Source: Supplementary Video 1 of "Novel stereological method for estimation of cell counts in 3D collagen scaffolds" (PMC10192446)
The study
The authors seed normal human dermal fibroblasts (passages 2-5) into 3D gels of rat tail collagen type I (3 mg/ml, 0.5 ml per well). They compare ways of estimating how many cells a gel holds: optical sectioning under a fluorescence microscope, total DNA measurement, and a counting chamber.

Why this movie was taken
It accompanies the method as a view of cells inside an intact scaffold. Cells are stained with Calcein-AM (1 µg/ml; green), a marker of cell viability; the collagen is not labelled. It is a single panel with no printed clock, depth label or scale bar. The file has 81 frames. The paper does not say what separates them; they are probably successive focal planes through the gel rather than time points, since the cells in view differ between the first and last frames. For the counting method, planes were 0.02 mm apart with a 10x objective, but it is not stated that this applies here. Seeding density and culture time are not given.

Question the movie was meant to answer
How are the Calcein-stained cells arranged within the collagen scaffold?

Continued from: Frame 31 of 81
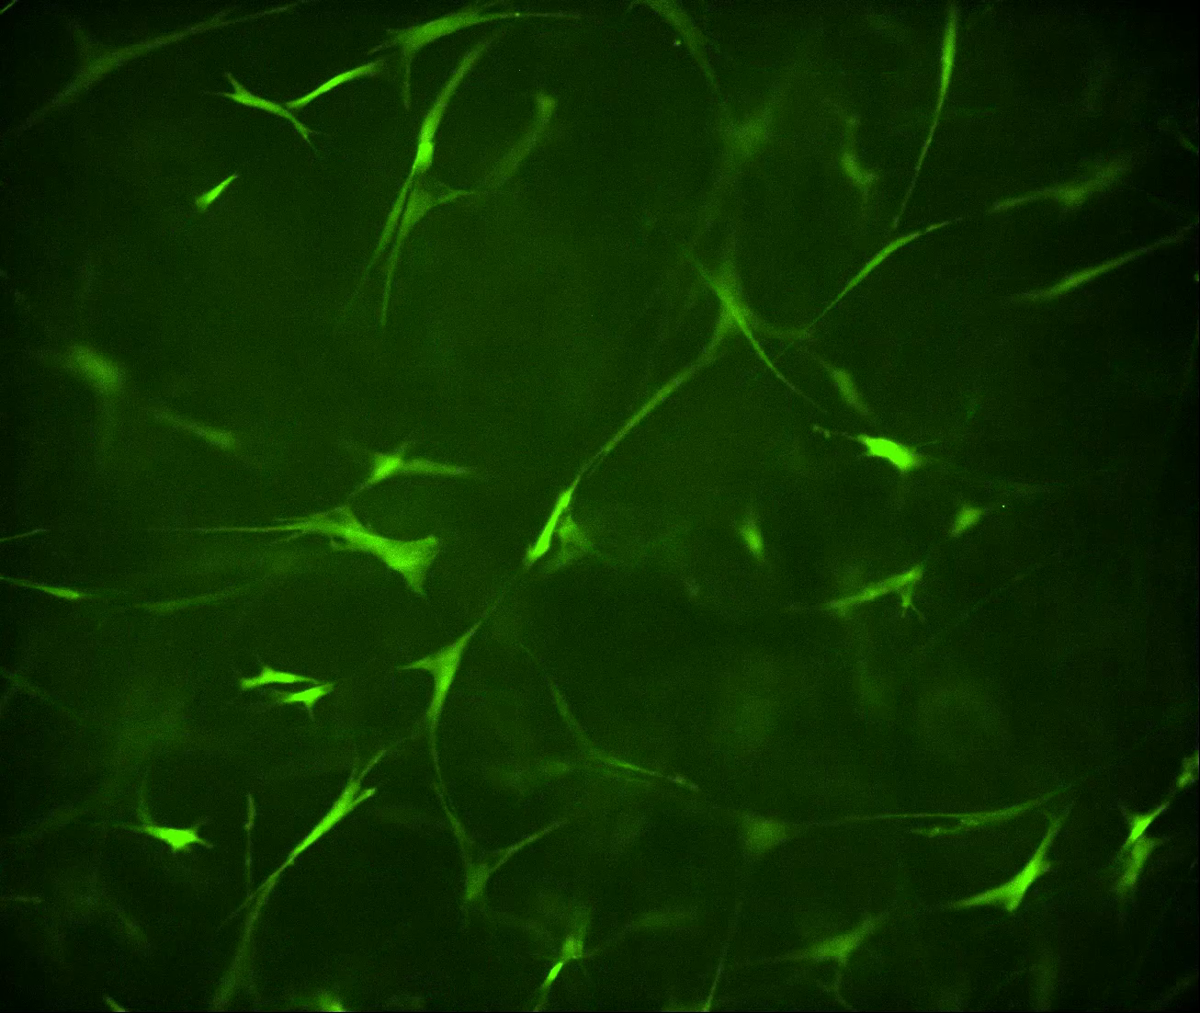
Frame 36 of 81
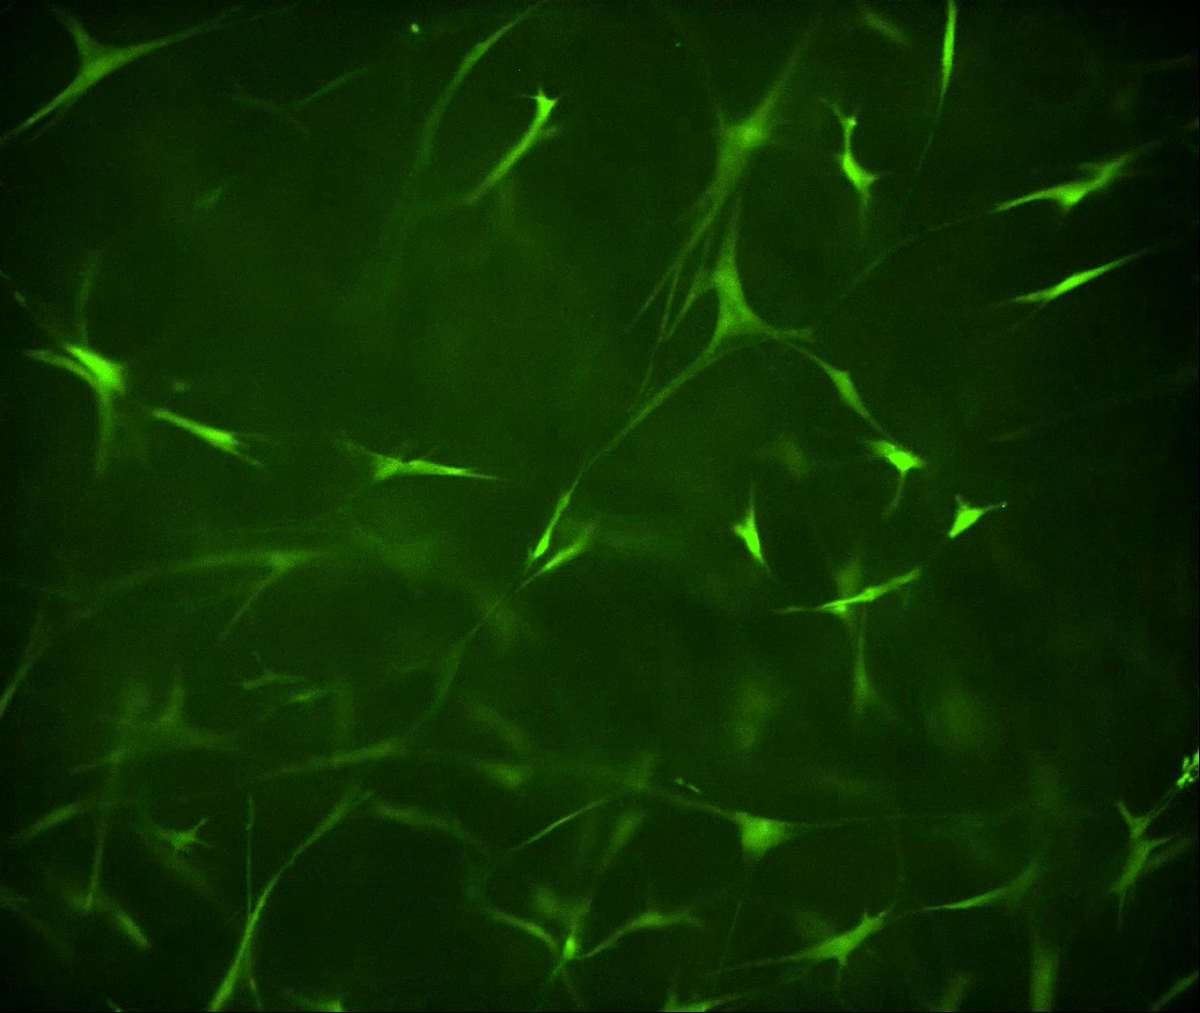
The string of fibroblasts across the gel tilts through depth, so no single level contains it. Its three-pointed cell and the branched cell below fade where they lie, while the branched cell at its upper end sharpens and the process linking it to the slender central body stays visible. Beyond that cell the series seems to continue: its right arm runs close to a newly sharp spindle, which reaches toward a short cell. Each may extend along collagen strained by its neighbours, though no junction is resolved.

Above, another cell emerges with several fine processes fanning down beside the upper branched cell, probably gripping separate fibrils in a shared tract.

The small upper-left cell fades only now, after staying bright through about 25 levels while shifting little sideways; most bodies last about seven. It therefore probably spans the gel along the depth axis, although two cells stacked in line would look similar. The two short cells at lower left lasted about 14 and 6 levels and leave only small prongs, so at least one may be small or poorly spread. Their fading reflects focus, not lost viability.

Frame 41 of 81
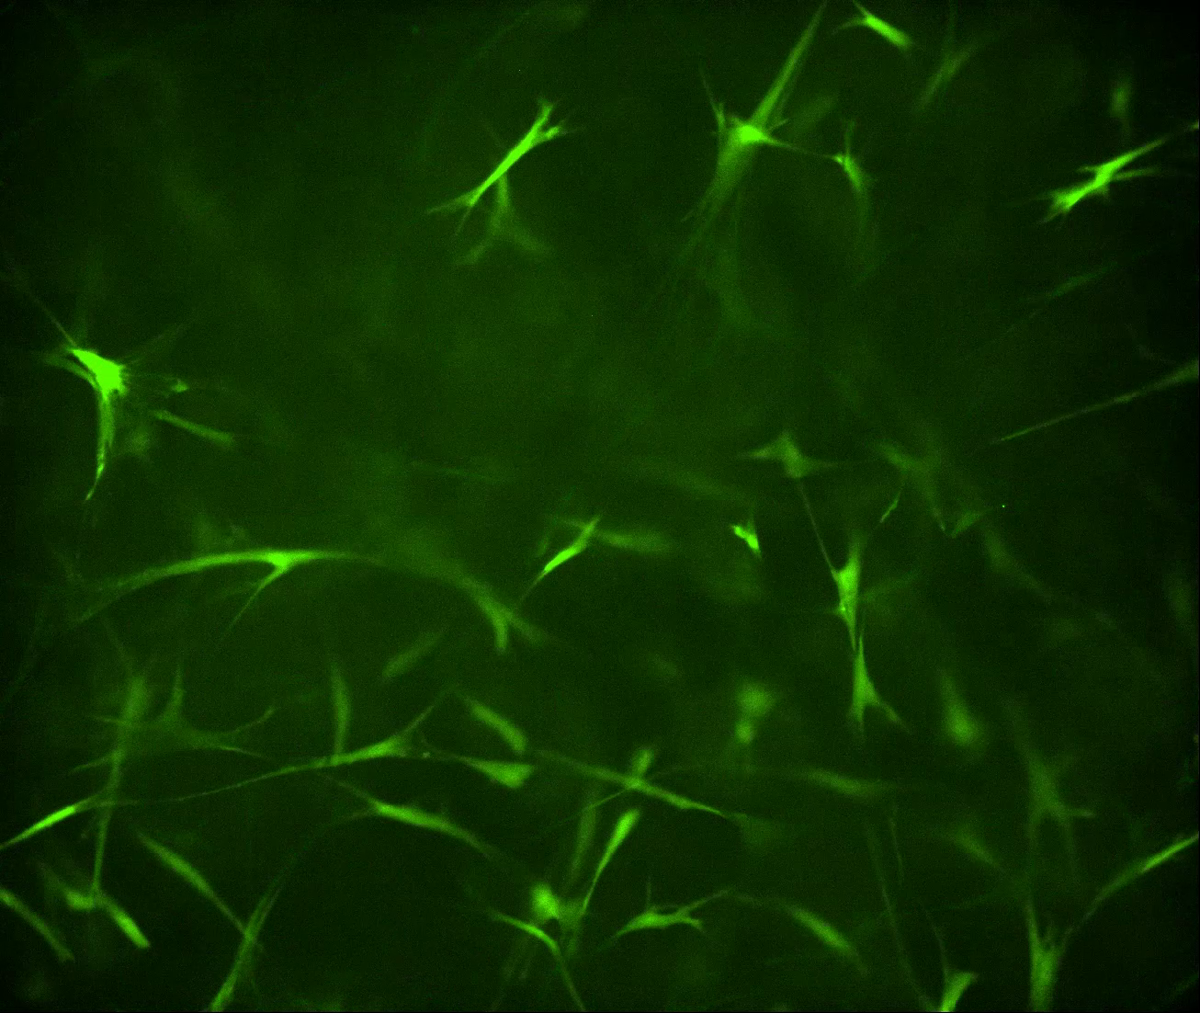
The fibroblasts form a second, differently oriented set of bridges just beyond the tilted string. As the string's upper branched cell and its right-hand spindle and short cells fade in place, a three-pointed cell sharpens below them. It sends a straight, thin process down to an elongated cell, which meets another end to end. The spindle that seemed part of this group fades separately, so it crossed at another level. The straight process suggests tension along a shared collagen path, though neither tension nor a junction is shown.

Above, the fan-armed cell's body and upper process sharpen while its lower fan dims, supporting one oblique cell anchored across several levels. Its fine side arm now reaches toward a small pronged neighbour. The left-hand stellate cell reveals many thin spikes, probably gripping fibrils in several directions.

At left, a long arched cell with a short lower branch sharpens from a blur, and other long cells sharpen across the lower field. The upper left and a band below the topmost cells hold almost no sharp cells. Living cells are thus unevenly distributed within this level, and sampling one region could misjudge the count.

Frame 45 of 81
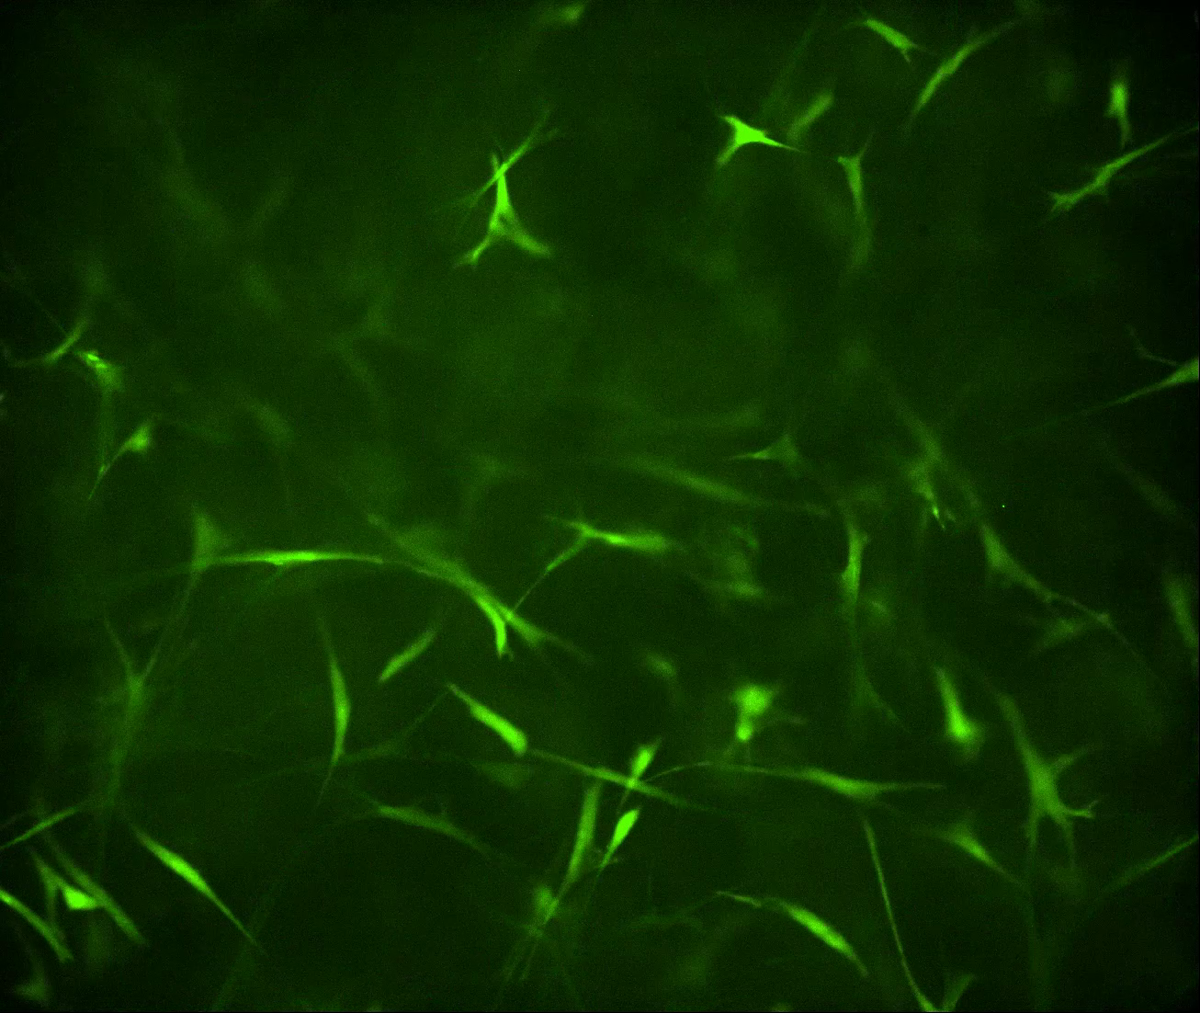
The fibroblasts cross and abut at closely spaced depths, so what looks like one long cell can be several. At left, the arched cell's left arm and lower branch fade while its right arm stays sharp and runs into a hook-ended cell sharpening beyond. A triangular body emerges at its other side, with a fine process descending toward a forked cell below. All may follow one curved collagen path, though neither the path nor a junction is shown.

At upper centre, a spindle dims as a three-armed cell sharpens beneath it, its upper arm crossing the spindle, so they are probably two cells. The fan-armed cell now loses its upper process as well as its fan, leaving a sharp three-cornered body; those arms may belong to an overlapping spindle, weakening my single-oblique-cell reading.

The straight-process bridge fades largely together, suggesting it lay in a thin layer. Short, nearly unbranched spindles sharpen below, again in place.

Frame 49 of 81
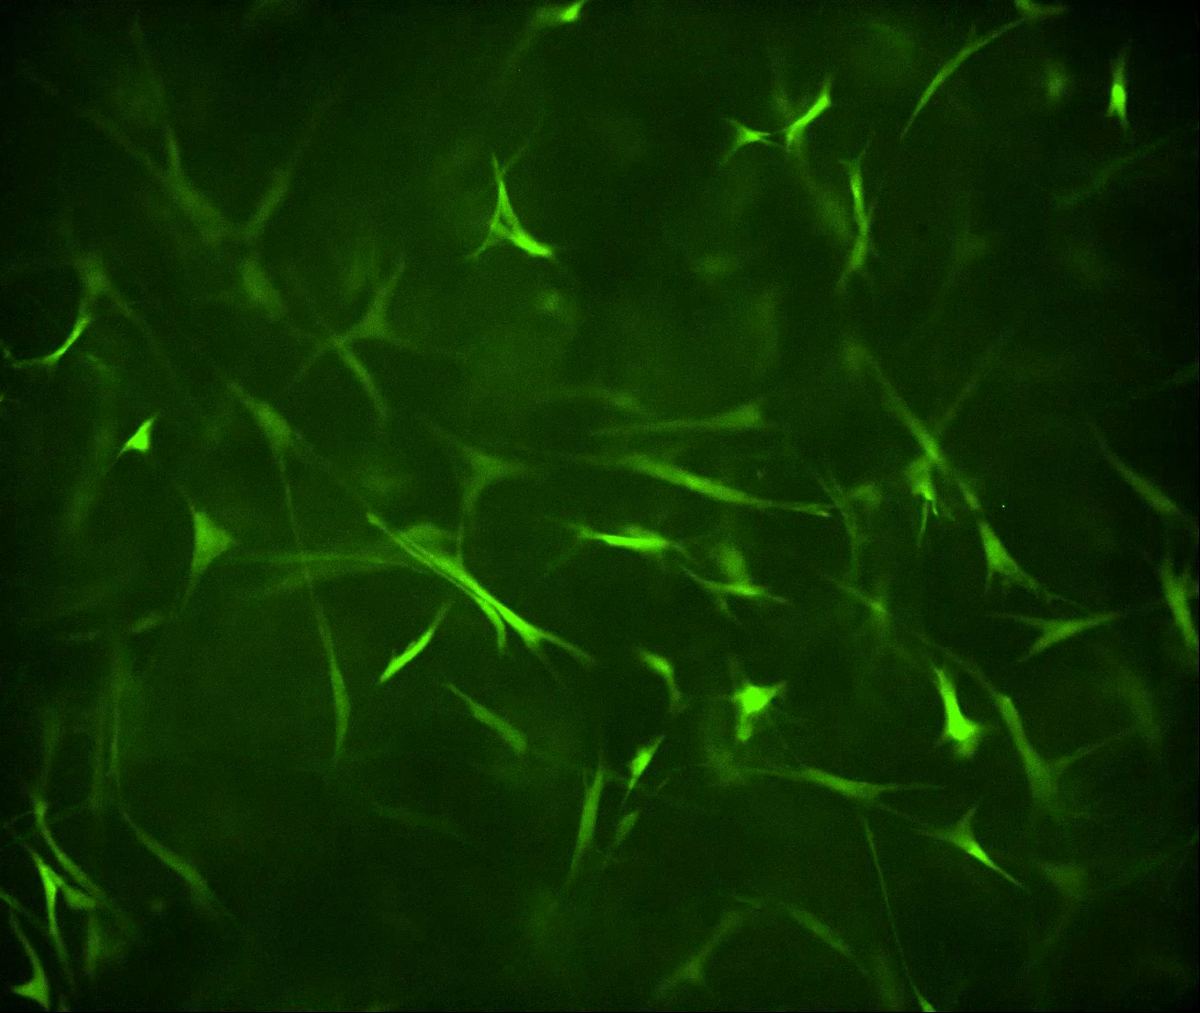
The fibroblasts show how tightly cells can run in parallel here. The hook-ended cell sharpens into two slender strands lying side by side along much of their length, one ending in the hook and the other continuing beyond it. They are either two cells on one collagen tract or one deeply forked cell. The arched cell fades while the triangular body stays sharp, so those two are probably separate.

The central cell beside the hook is tilted: its fine lower-left process fades while its right end sharpens toward a small cell coming into focus. At left, the slim spindle's upper process now continues as a thin, nearly straight strand to a spindle emerging above, suggesting another long bridge, though no junction is resolved.

At upper centre, the crossing spindle dims while the three-armed cell stays, supporting two cells. Large branched cells emerge across the upper left as lower-field spindles fade, so the region populated by living cells shifts with depth.

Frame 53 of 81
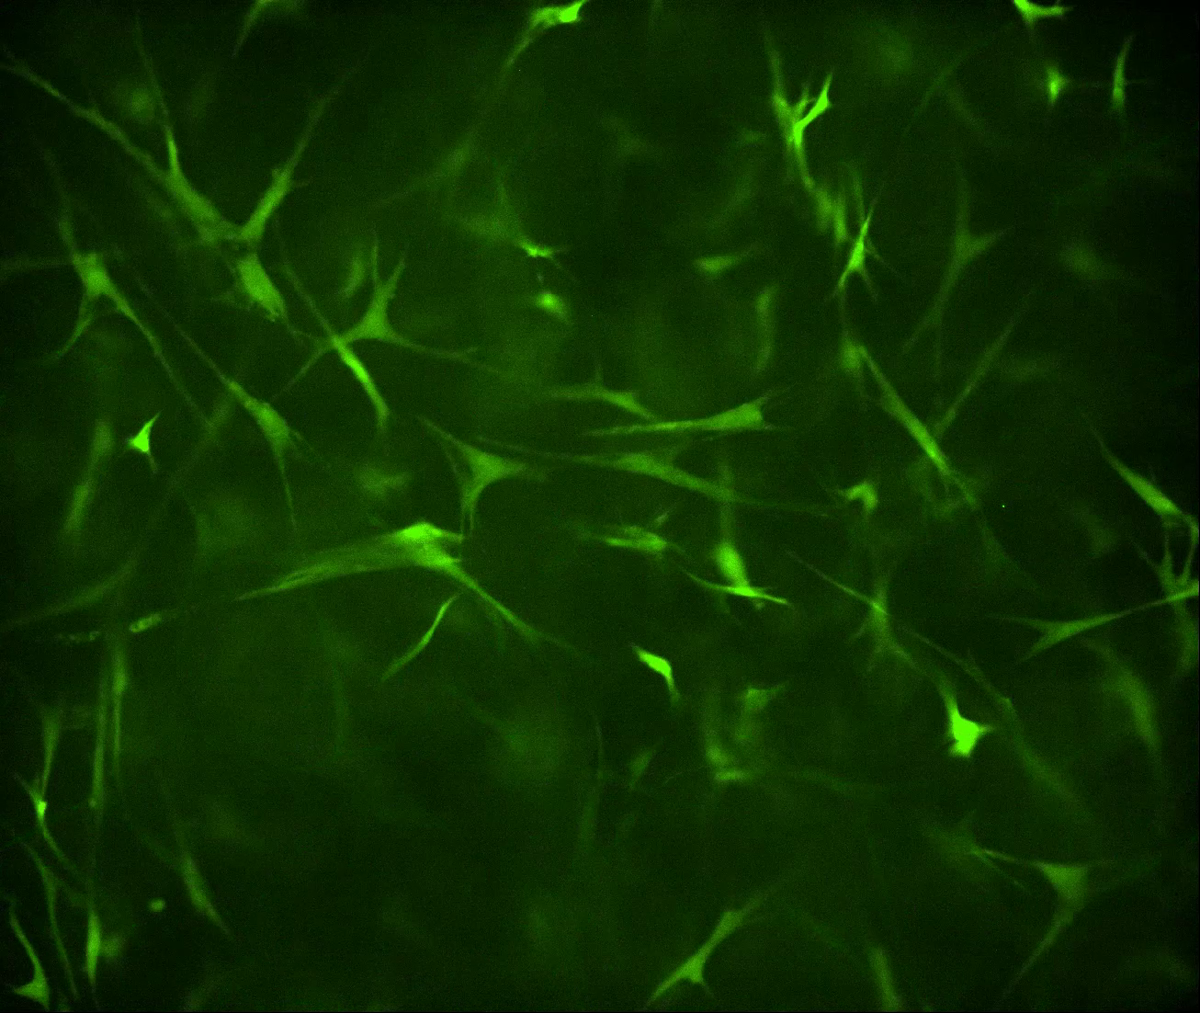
The large fibroblasts at upper left are among the most widely spread so far. One sends two long arms up from its body in a V, and a second reaches toward the spindle beside it; such arms probably let one cell grip collagen over a wide area. Both sharpen from blurs already in place, again fitting depth.

The paired strands near the centre now look more like two cells. The hook-ended strand fades along its length, while the other stays continuous with a newly sharp body that fans broadly to the left. A three-pointed cell above drops fine twin strands to that body's edge, so close apposition is likely, though adhesion is not shown.

The fan tapers to a point, and a faint dotted line carries on from it to a bright, beaded row farther left. The row is therefore probably the far end of that cell's process, swollen at intervals, though a neighbour's tip or cell fragments on the same line are possible.

On the suspected left-hand bridge, the upper spindle sharpens while the lower fades, leaving only part of the strand: it runs obliquely through depth. Much of the lower centre is now almost empty of sharp cells, continuing the shift in local density.

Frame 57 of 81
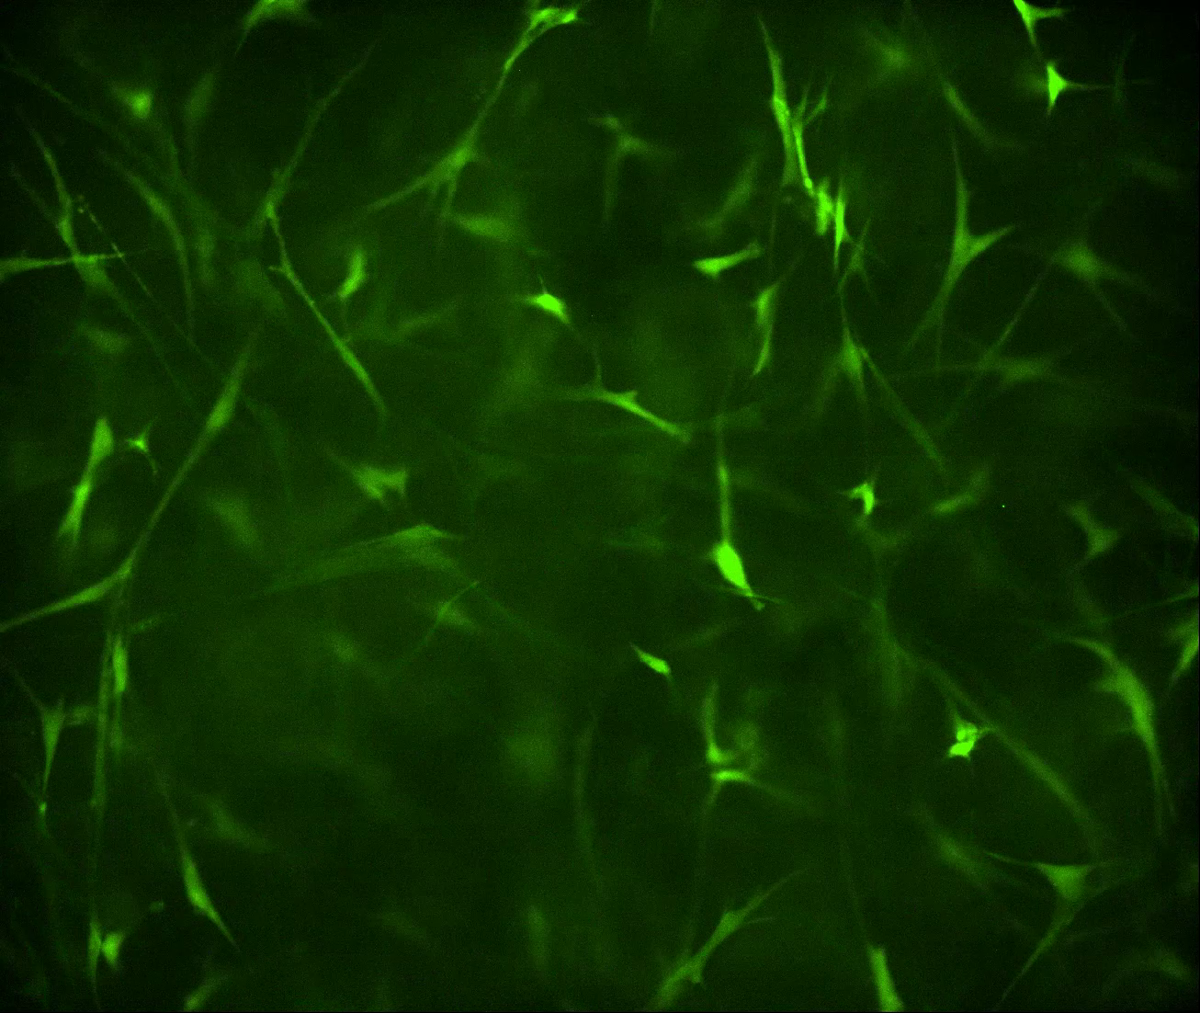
The fibroblasts change orientation from one level to the next, so neighbours in depth can cross almost at right angles. At left, a long spindle sharpens from an existing blur and runs beneath the fading spindle of the suspected bridge, crossing its line. Any collagen tracts guiding these cells are therefore probably thin and local.

The V I assigned to one large cell may be two cells: its body and left arm fade, while its right arm remains and now meets the thin upper process of the neighbouring spindle. A single tilted cell is still possible.

A fine, beaded process now appears along the upper part of the bridge's line, longer than the strand seen before. The beads could be varicosities, or membrane left on fibrils by a retracting tip.

Near the centre, a compact, bright cell reveals one long process above it, so a cell that looks poorly spread at one level may be well extended at another.

